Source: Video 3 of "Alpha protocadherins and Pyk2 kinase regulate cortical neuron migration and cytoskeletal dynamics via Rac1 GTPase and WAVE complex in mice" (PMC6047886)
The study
The authors study the protocadherin alpha (Pcdhα) family of cell-surface adhesion proteins in developing mouse cortical neurons, using shRNA knockdown delivered by in utero electroporation, and examine neuron migration and the actin cytoskeleton.

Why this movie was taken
It follows live single neurons at stage 1 of culture, the early stage the authors define as a cell body surrounded by flattened lamellipodia, before definitive processes form. Mouse cortices were electroporated at E15.5, dissociated at E17.5, and grown on poly-lysine/laminin for 24 h. Left panel, 'Ctl': control neuron (scrambled shRNA is the control in related experiments). Right panel, 'aKD': neuron with Pcdhα knocked down. The greyscale signal is probably the co-electroporated GFP filling the cell, though the caption does not say so. Confocal imaging, 10-15 optical sections at 1 µm steps, one frame per 5 min; printed clock 00:00 to 04:30, read as h:min. Scale bar 20 µm.

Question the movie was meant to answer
How do the outline and edge protrusions of each neuron behave over time, and does this differ between control and knockdown?

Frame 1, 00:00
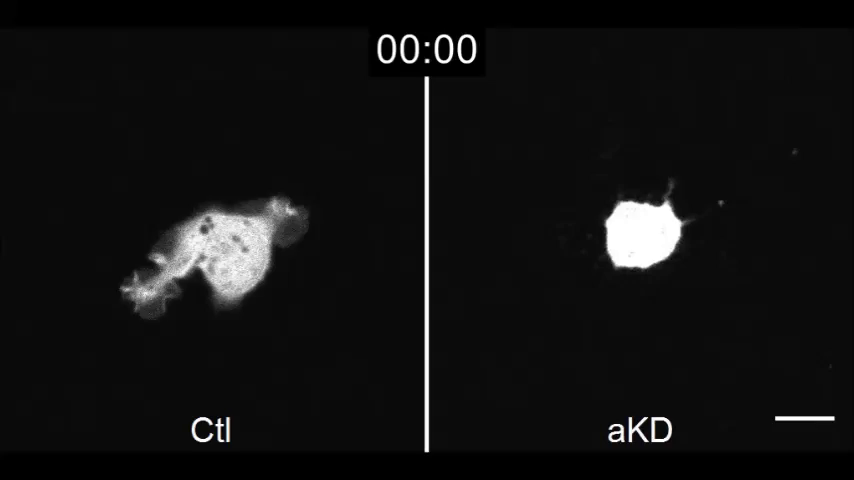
A cortical neuron one day in culture must break its round symmetry before it can grow an axon or dendrites, and it starts by pushing flat lamellipodia over the laminin. In neurons and other cells, Rac activates the WAVE complex, which switches on Arp2/3 to build the branched actin that drives such sheets forward; parallel actin bundles make the thinner filopodia. Retrograde flow and myosin pull the edge back, so protrusions are normally tried and withdrawn repeatedly. The Pcdhα cytoplasmic tail is known to recruit the WAVE complex through a WIRS motif and to restrain Pyk2, a kinase that inhibits Rac1 (PMC7811963), so the knockdown asks whether a lone neuron needs this protein to build and move its edge.

The control neuron is already spread and roughly bipolar: two opposite extensions end in thin, dim fans, with brighter folds that are probably ruffles where cytoplasm is thicker. Dark spots in its cell body are probably vacuoles that exclude the presumed GFP fill. The knockdown neuron is compact and nearly round, covering less than half the control's area, with two thin, filopodium-like spikes, a fainter third and no obvious lamellipodial fan, even though its saturated signal should favour seeing a dim sheet. This fits weak branched-actin protrusion, but one frame of one cell cannot exclude late attachment, poor health or a passing retraction.

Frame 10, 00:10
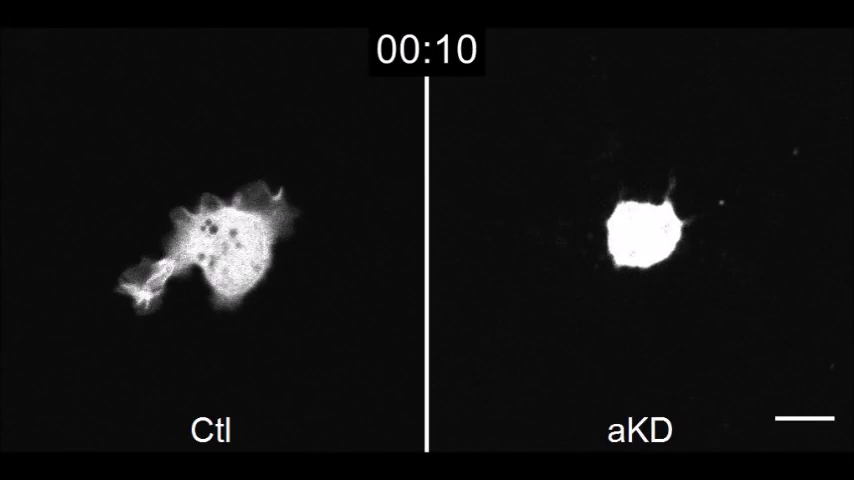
The control neuron is rebuilding its edge in local, minutes-long cycles while its cell body stays in place. By 00:05 the fan on its longer extension has collapsed to a narrow, blunt stub; by 00:10 it has reopened as a thin sheet with bright folds. Meanwhile the smooth upper flank puts out small, bright-rimmed lobes that flatten into dim lamellae, and the opposite fan spreads along the body. Nearby regions withdraw and advance together, so protrusion is probably set locally: Arp2/3 branching wins where Rac–WAVE is active, and retrograde flow or myosin wins where adhesion slips. Both ends stay extended while their sheets come and go, so the two-ended axis outlasts the individual protrusions that decorate it.

The knockdown neuron keeps almost the same outline; its two thin spikes and the fainter third persist, and no sheet opens. Bundled-actin filopodia can form with little branched actin, so this fits weak WAVE-driven protrusion, although ten minutes cannot exclude poor health.

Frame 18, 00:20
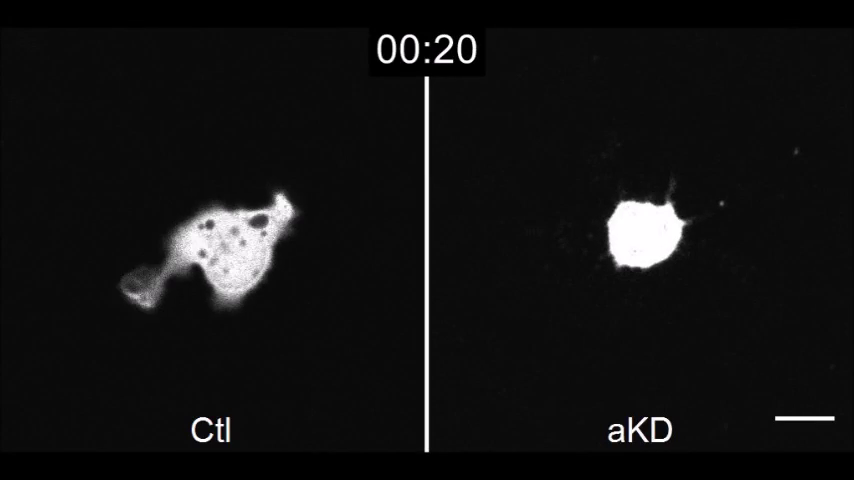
The control neuron swings toward withdrawal along its upper flank, and may be swallowing fluid as its ruffles fold back. By 00:15 its small lobes have given way to one bright-rimmed lobe and a broad thin fan at the upper corner. By 00:20 the flank is smooth and the fan has shrunk to a bright, thick knob, as expected when retrograde flow and myosin outpace Arp2/3 assembly and cytoplasm gathers in the shortened edge.

A dark void about 6 µm long now sits beside the knob's base, where none was visible five minutes earlier. It is probably a macropinosome sealed by collapsing ruffles, though vacuole fusion or a gap beneath folded membrane is possible; some of the smaller vacuoles may have the same origin. The opposite extension narrows, then reopens its sheet, so the two ends are out of step.

The knockdown neuron keeps its outline and thin processes and opens no sheet, extending its quiescence to twenty minutes.

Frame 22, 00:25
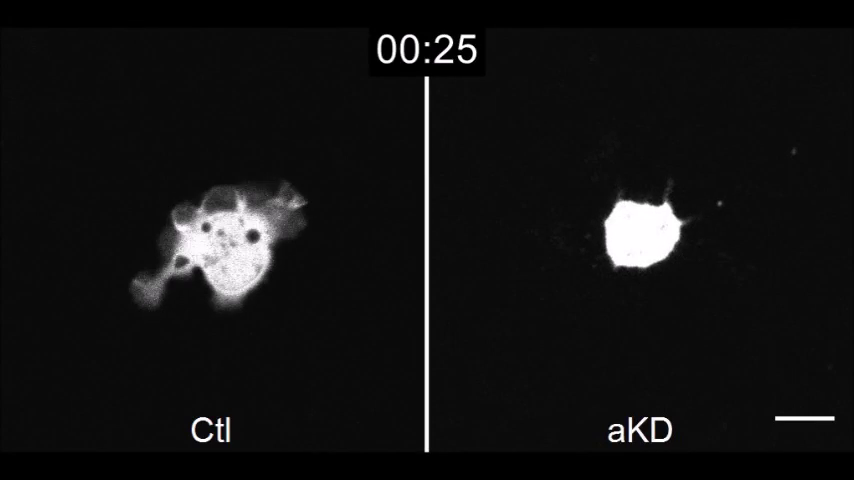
The control neuron swings back from withdrawal to protrusion. The upper flank, smooth five minutes ago, now carries several thin lamellae, and the thick knob has reopened into a dim, ragged fan. Such speed suggests a burst of Rac–WAVE–Arp2/3 assembly across this side, with the body staying in place. Two rounded lobes, about 8 and 11 µm across, have bright borders around dim centres, probably upright ruffles bounding thin sheets, a shape that could close into macropinocytic cups. Meanwhile the opposite extension's neck narrows and its fan contracts, so the ends remain out of step.

The large void is probably the rounder, roughly 5 µm one now lying farther inside the cell body. Rounding and inward movement favour a sealed macropinosome over a gap under folded membrane. Another angular void appears at the narrowing neck, where fluid uptake and a membrane gap both remain possible.

The knockdown neuron keeps its compact outline and thin spikes, with no sheet opening, so it shows no comparable burst.

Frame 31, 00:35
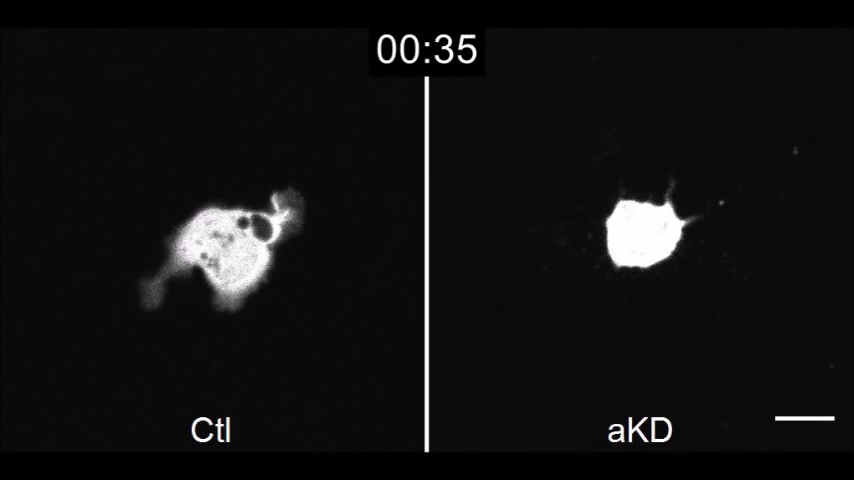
The control neuron pulls back the protrusive burst along its upper flank within five minutes and confines activity to its upper corner. By 00:30 the lamellae and both rounded lobes have gone, and the corner carries a narrow arm ending in a bright-rimmed loop. By 00:35 a dim fan with a bright fold has reopened there, so Arp2/3-driven assembly probably resumes locally while retrograde flow keeps the flank smooth. The opposite fan and a small lower lamella persist.

An oval void about 7 by 9 µm now lies at the arm's base beside a rounder one of about 4 µm. The smaller is probably the earlier 5 µm void, pushed along the flank and losing fluid, and the larger a new macropinosome from the folding corner, though swelling of the old void is possible. The flank lobes left no comparable voids, so they probably collapsed unsealed. The angular neck void is gone by 00:30. A small void near the neck lies where one already sat before the angular void appeared, so an unsealed gap that reopened is the simplest reading.

The knockdown neuron still opens no sheet; its side spike is perhaps slightly longer.

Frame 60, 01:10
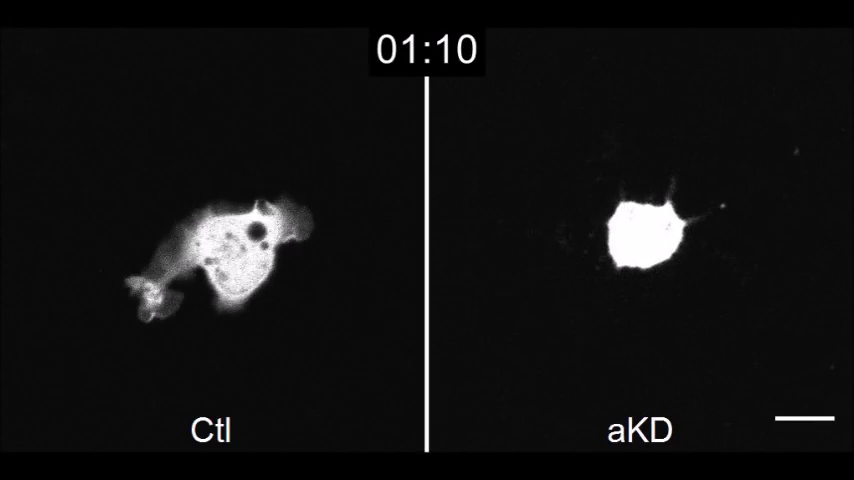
The control neuron's protrusion seems to travel along its edge from the upper flank toward the longer extension, and then the flank fires again. The upper-corner arm thickens and withdraws by 00:40, then lamellae burst along the upper flank by 00:45. The active zone shifts toward the extension by 00:55, covering several micrometres per minute, and most flank sheets retract by 01:00. By 01:05 a new sheet about 9 µm deep spans the flank; by 01:10 it has mostly collapsed, and the extension's tip is a ruffled, many-lobed fan. Recurrent waves of Rac–WAVE–Arp2/3 activation with trailing inhibition could do this, as in other cells, but separate local bursts explain it equally well.

The largest void shrinks abruptly between 00:45 and 00:50, leaving perhaps a small remnant: probably fluid loss, reopening to the outside or movement out of focus. As the flank sheets collapse, a new oval void, about 8 by 4 µm, appears beneath that edge at 01:00, then lies rounder and deeper at 01:05 and 01:10, strengthening the macropinosome reading. Several voids of roughly 2 µm crowd the corner at 01:05 and are mostly gone five minutes later, perhaps by fusion or emptying.

The knockdown neuron opens no sheet over seventy minutes. Its side spike now reaches a pre-existing bright spot, so slight filopodial extension is possible, but the spike may simply be more visible.

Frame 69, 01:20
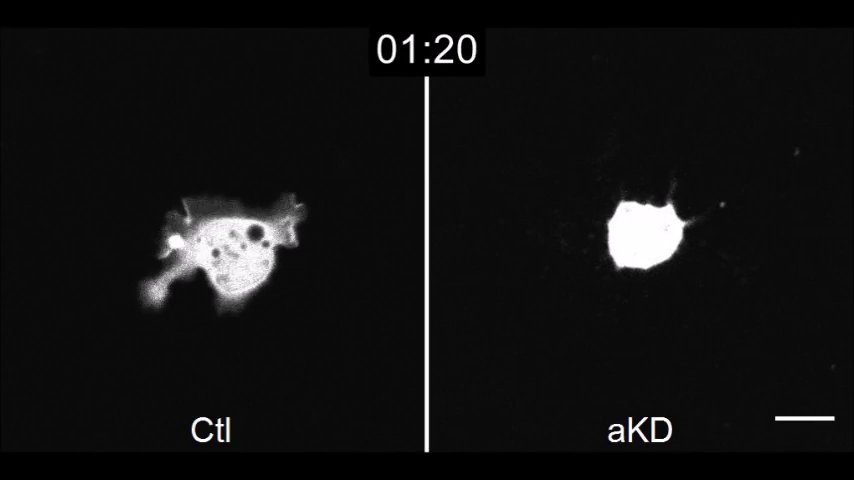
The control neuron moves protrusion back onto its upper flank while withdrawing its longer extension, so its main site of growth keeps changing. By 01:15 new lobed lamellae open along the flank and the extension's ruffled fan narrows. By 01:20 a broad thin sheet spans the flank, while the extension has shortened by several micrometres to a stalk with a thick, blunt tip. Rac–WAVE–Arp2/3 assembly probably dominates along the flank as retrograde flow or myosin gathers the tip. The corner fan crumples into bright folds. This return to the flank further weakens a simple one-way wave and favours recurrent local bursts, although waves could still travel both ways.

A compact bright mass, about 5 µm across, appears at the flank–extension junction within five minutes, probably folded ruffles or cytoplasm gathered in a collapsed lobe; a bleb is possible. The large void persists while shrinking from about 6.5 to 5.5 µm, supporting a sealed compartment that is losing fluid.

The knockdown neuron remains compact, with persistent spikes and no sheet.

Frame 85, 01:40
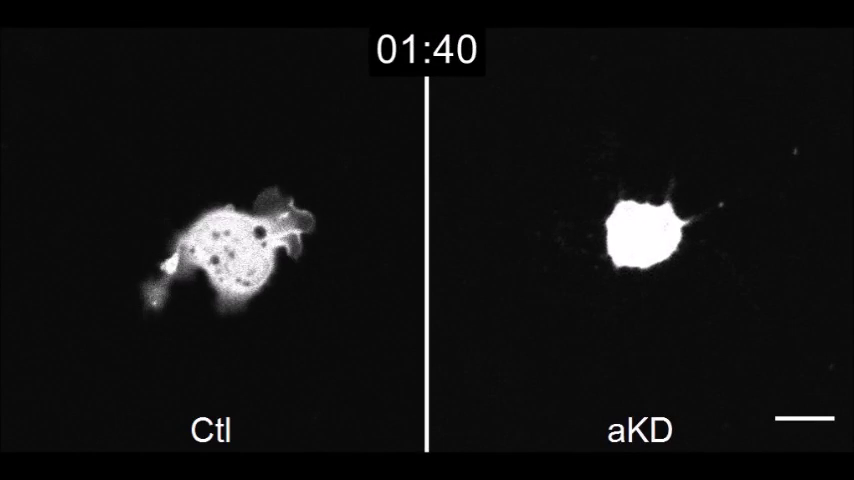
The control neuron cycles protrusion quickly, losing its upper-flank sheet twice and rebuilding it once in twenty minutes. The sheet collapses by 01:25, spans the flank again by 01:30, becomes a broad fan beside the longer extension by 01:35, and is gone by 01:40. The corner stays active throughout, ending as several ruffle-edged lobes. Rac–WAVE–Arp2/3 assembly probably restarts locally soon after each withdrawal, though five-minute sampling may miss faster cycles. The fan by the extension gives way to a bright wedge at its narrowing neck, supporting the idea that the earlier bright mass, gone by 01:25, was a crumpled sheet.

The large void shrinks gradually from about 5.5 to 4.5 µm, as a sealed macropinosome losing fluid and membrane would, although focal drift could contribute.

The knockdown neuron is not inert: its upper spike, already about 8 µm long, turns thick and several times brighter by 01:30 while lengthening by only 1–2 µm, then thins and fades by 01:40. Cytoplasm probably fills a standing process here, with or without new actin growth. The change makes cell death less likely, yet the spike never broadens into a sheet.

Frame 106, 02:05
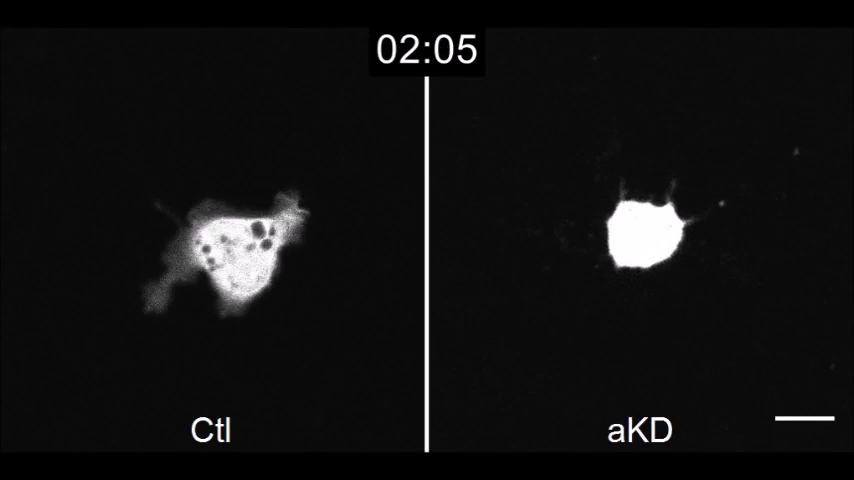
The control neuron briefly adds a thin, filopodium-like process to its repertoire and continues to convert ruffles into voids. By 01:45 the process rises beside the collapsed wedge at the flank–extension junction. By 01:50 it is about 20 µm long and carries small side veils, suggesting bundled actin with local Arp2/3 branching. It then thins and fades to a faint trace by 02:05, so it was not a committed neurite, although a retraction fibre filling with cytoplasm is possible.

As the corner's lobes refold, a second void of about 5 by 4 µm lies beside the older one at 01:45; it stretches to about 7 µm by 01:50 and has gone by 01:55, so this pocket probably emptied or reopened. Flank sheets keep cycling. At 02:00 a cup-like lobe about 13 µm across stands beside the corner, bright-bordered around a dark centre. By 02:05 it has collapsed, and a roughly 5–6 µm void lies beneath its site beside the older one. This is among the best evidence so far for macropinocytosis, though closure itself was not captured. The thick cytoplasm also draws inward, leaving a dim lamella by the extension.

The knockdown neuron's spikes brighten and fade, but no sheet opens.

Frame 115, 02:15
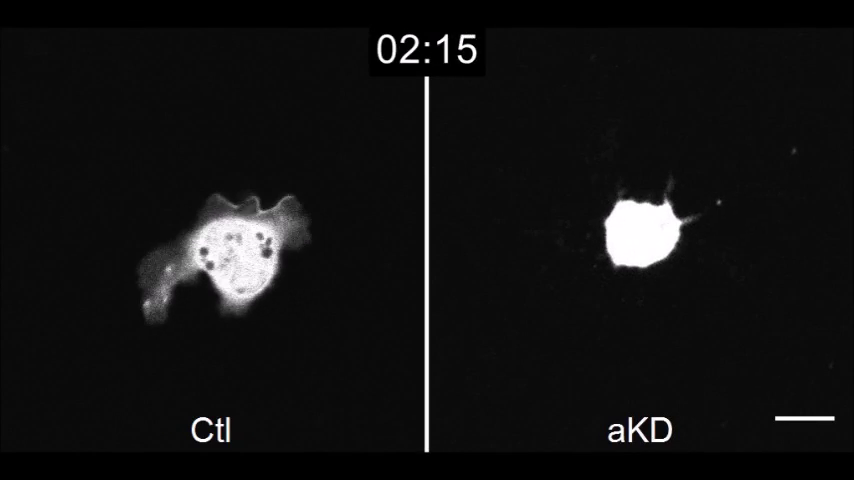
The control neuron moves protrusion from one side of its edge to another and recovers a near-continuous sheet along the upper flank within five minutes. By 02:10 the corner fan has narrowed, while a lobe with a bright, looped fold rises at the flank–extension junction. By 02:15 the fold is gone without leaving an obvious new void, so it probably flattened or collapsed unsealed. A scalloped lamella now spans the flank and merges with the widened corner fan. Its thin, bright rim probably marks ruffling where Arp2/3-driven growth meets uneven adhesion or retraction. The extension's neck also widens into a dim sheet.

The roughly 5–6 µm void persists through 02:10, then gives way to two small ones beside the older 4 µm void. A macropinosome may have fragmented or lost fluid, although reopening or focal drift could look similar.

The knockdown neuron keeps its compact body and spikes, with no comparable sheet.

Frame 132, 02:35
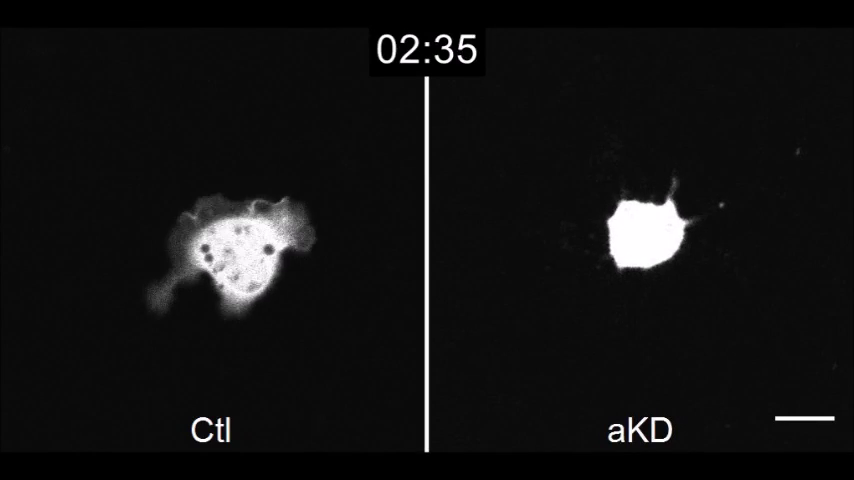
The control neuron keeps its upper-flank sheet open for the full twenty minutes, longer than in earlier cycles, while its long extension folds and finally shortens. The scalloped lamella fills into a smooth, broad sheet by 02:25 and then spreads toward the extension, so Rac–WAVE–Arp2/3 assembly probably stays ahead of retrograde flow here. The extension's fan crumples into a pointed tip at 02:20, raises bright-edged folds around a dark lobe at 02:25, and draws back to a dim tip on a thin neck by 02:35, about 3 µm shorter.

The usually quiet margin opposite the extension also stirs: at 02:25 a short bright fold stands on it with an irregular void of about 5 by 3 µm beneath, and both are gone by 02:30, so that pocket probably never sealed. A bright-rimmed loop, about 8 by 12 µm, rises below the corner at 02:30, but has given way to a wide fan by 02:35 without leaving a comparable void, so this cup probably flattened unsealed. By 02:20 the three neighbouring voids have become one of about 4 µm, which then persists. Fusion is plausible, though the two small voids could simply have shrunk or left focus.

The knockdown neuron keeps its compact body and thin spikes and opens no sheet.

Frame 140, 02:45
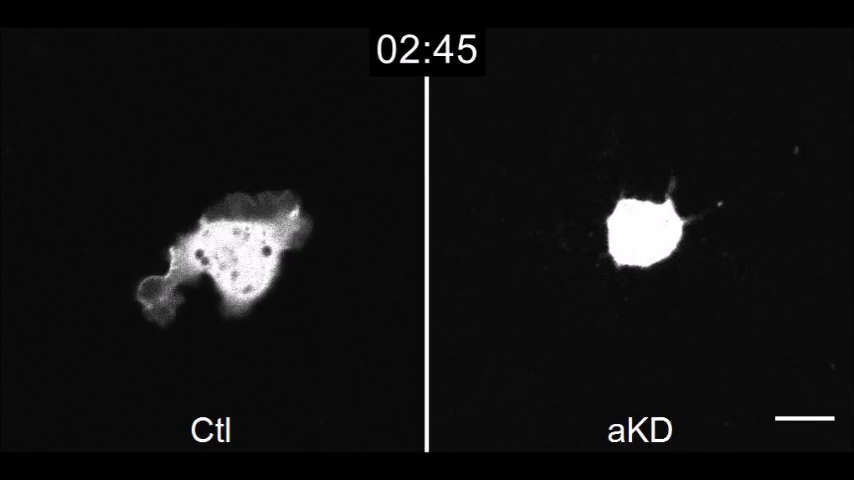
The control neuron ends its long-lived flank sheet abruptly, then rebuilds it and revives its long extension together. By 02:40 the upper flank is bare, with bright, pointed folds crumpled at the corner, so retrograde flow or myosin probably overtook Arp2/3 assembly there. By 02:45 a new thin sheet reaches roughly 10 µm out along about 30 µm of edge. Its front gained about 6 µm, a net advance of at least 1 µm per minute, while the thick cytoplasm behind it drew inward and left more of the thin sheet exposed. The extension, little changed while the flank collapsed, now opens a ragged fan and a round, bright-rimmed lobe about 11 µm across, probably a ruffle that could form a macropinocytic cup. With both sites growing at once, strict alternation between ends looks unlikely, favouring partly independent local Rac–WAVE activation.

The 4 µm void near the corner and the two smaller ones near the neck persist. The flank's collapse leaves no obvious new void, so that sheet probably withdrew unsealed.

The knockdown neuron keeps its compact body and thin spikes and opens no sheet.

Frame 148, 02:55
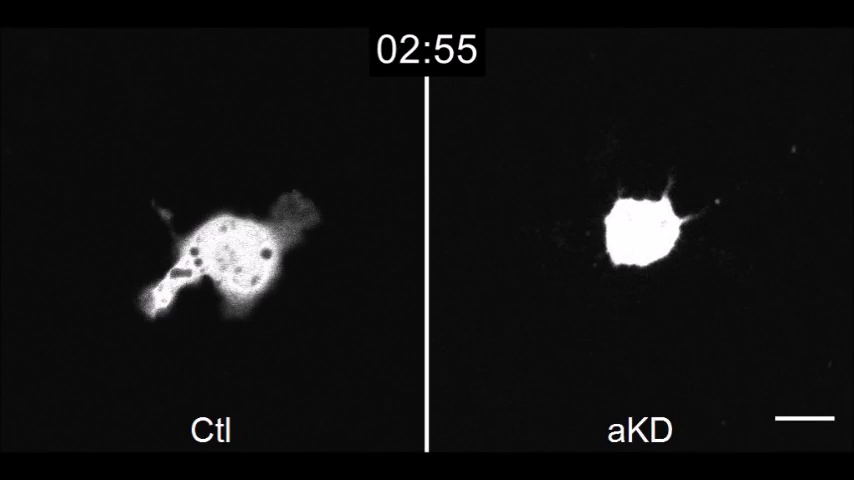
The control neuron gives up its flank sheet again and shifts to other kinds of protrusion. By 02:50 the roughly 10 µm deep sheet is reduced to dim stubs, so retrograde flow or myosin probably overtook Arp2/3 assembly; by 02:55 the flank is bare while the corner reopens a rounded fan. A thin process about 14 µm long also appears at the flank–extension junction, near the earlier transient one. Its tip lies beyond the edge visible at 02:45 and 02:50, favouring rapid bundled-actin growth over a retraction fibre from this sheet.

The extension's lobe folds at 02:50, then gives way to a narrow, thicker process filled with bright cytoplasm. An elongated void, about 7 by 3 µm, now lies in its neck. Folding ruffles may have trapped fluid there, but without visible rounding or inward movement, an unsealed gap remains possible. The older corner and neck voids persist.

The knockdown neuron keeps its compact body and spikes, with no sheet.

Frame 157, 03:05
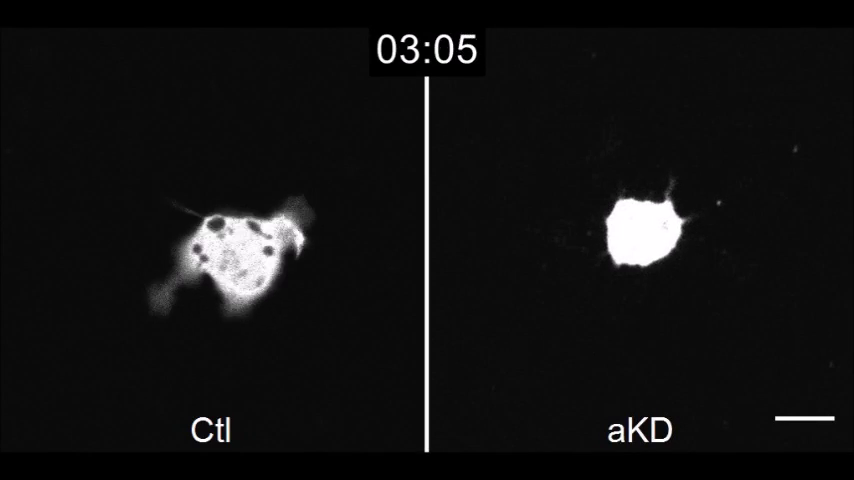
The control neuron opens and collapses a row of lamellae along its upper flank, probably taking in fluid as they fold. By 03:00 the bare flank carries scalloped lobes about 5 µm deep, with bright upright folds at one end and on the corner fan. By 03:05 the lobes are gone, and two voids lie just beneath that edge: an oval about 6 by 5 µm and an elongated one with a narrow tail. Voids under recent ruffles fit macropinocytosis, but the tailed one could still be an open gap between folds, and closure was not seen. The corner fan crumples into a bright, curved fold, probably as retraction overtakes Arp2/3 assembly.

The extension loses its bright cytoplasm by 03:00, and its elongated neck void vanishes without visible rounding or inward movement, favouring a transient unsealed gap. The thin process persists without its thicker patch, its base now farther along the flank.

The knockdown neuron's side spike fades or shortens; no sheet opens.

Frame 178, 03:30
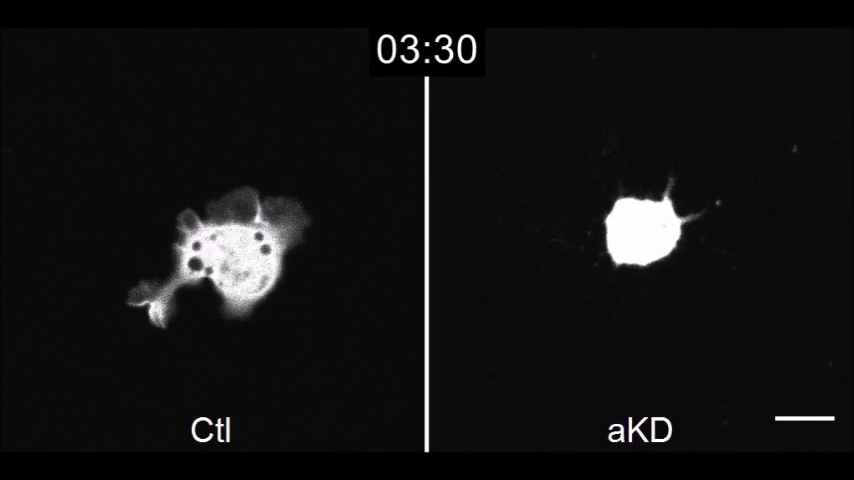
The control neuron first quiets its flank, then restarts protrusion there and at both ends. At 03:10 only the corner carries a smooth fan, and the thin process is fading. Low sheets edge the flank at 03:15, and by 03:20 a bright-rimmed lobe about 10 µm long stands near that process's base; it vanishes and a smaller one reopens there by 03:30, perhaps marking a persistent Rac–WAVE site. The corner crumples at 03:25, yet five minutes later sheets about 12 µm deep span flank and corner, so Arp2/3-driven assembly restarts rapidly. The extension sprouts looped ruffles and splits into two lobes on a narrowing neck.

The tailed void probably sealed and rounded by 03:10, while its oval neighbour largely disappeared, perhaps by reopening. The two corner voids then become one, consistent with fusion or loss. As the corner crumples at 03:25, a row of voids up to about 3 µm across, one of them crescent-shaped, appears beneath it, and only two remain there by 03:30, so some were probably pockets that reopened. After the extension ruffles, a roughly 5 µm round void appears at its neck, probably a new macropinosome.

The knockdown neuron's side spike varies and finishes thicker, so cytoplasm, and perhaps actin, still moves in it, but no sheet opens.

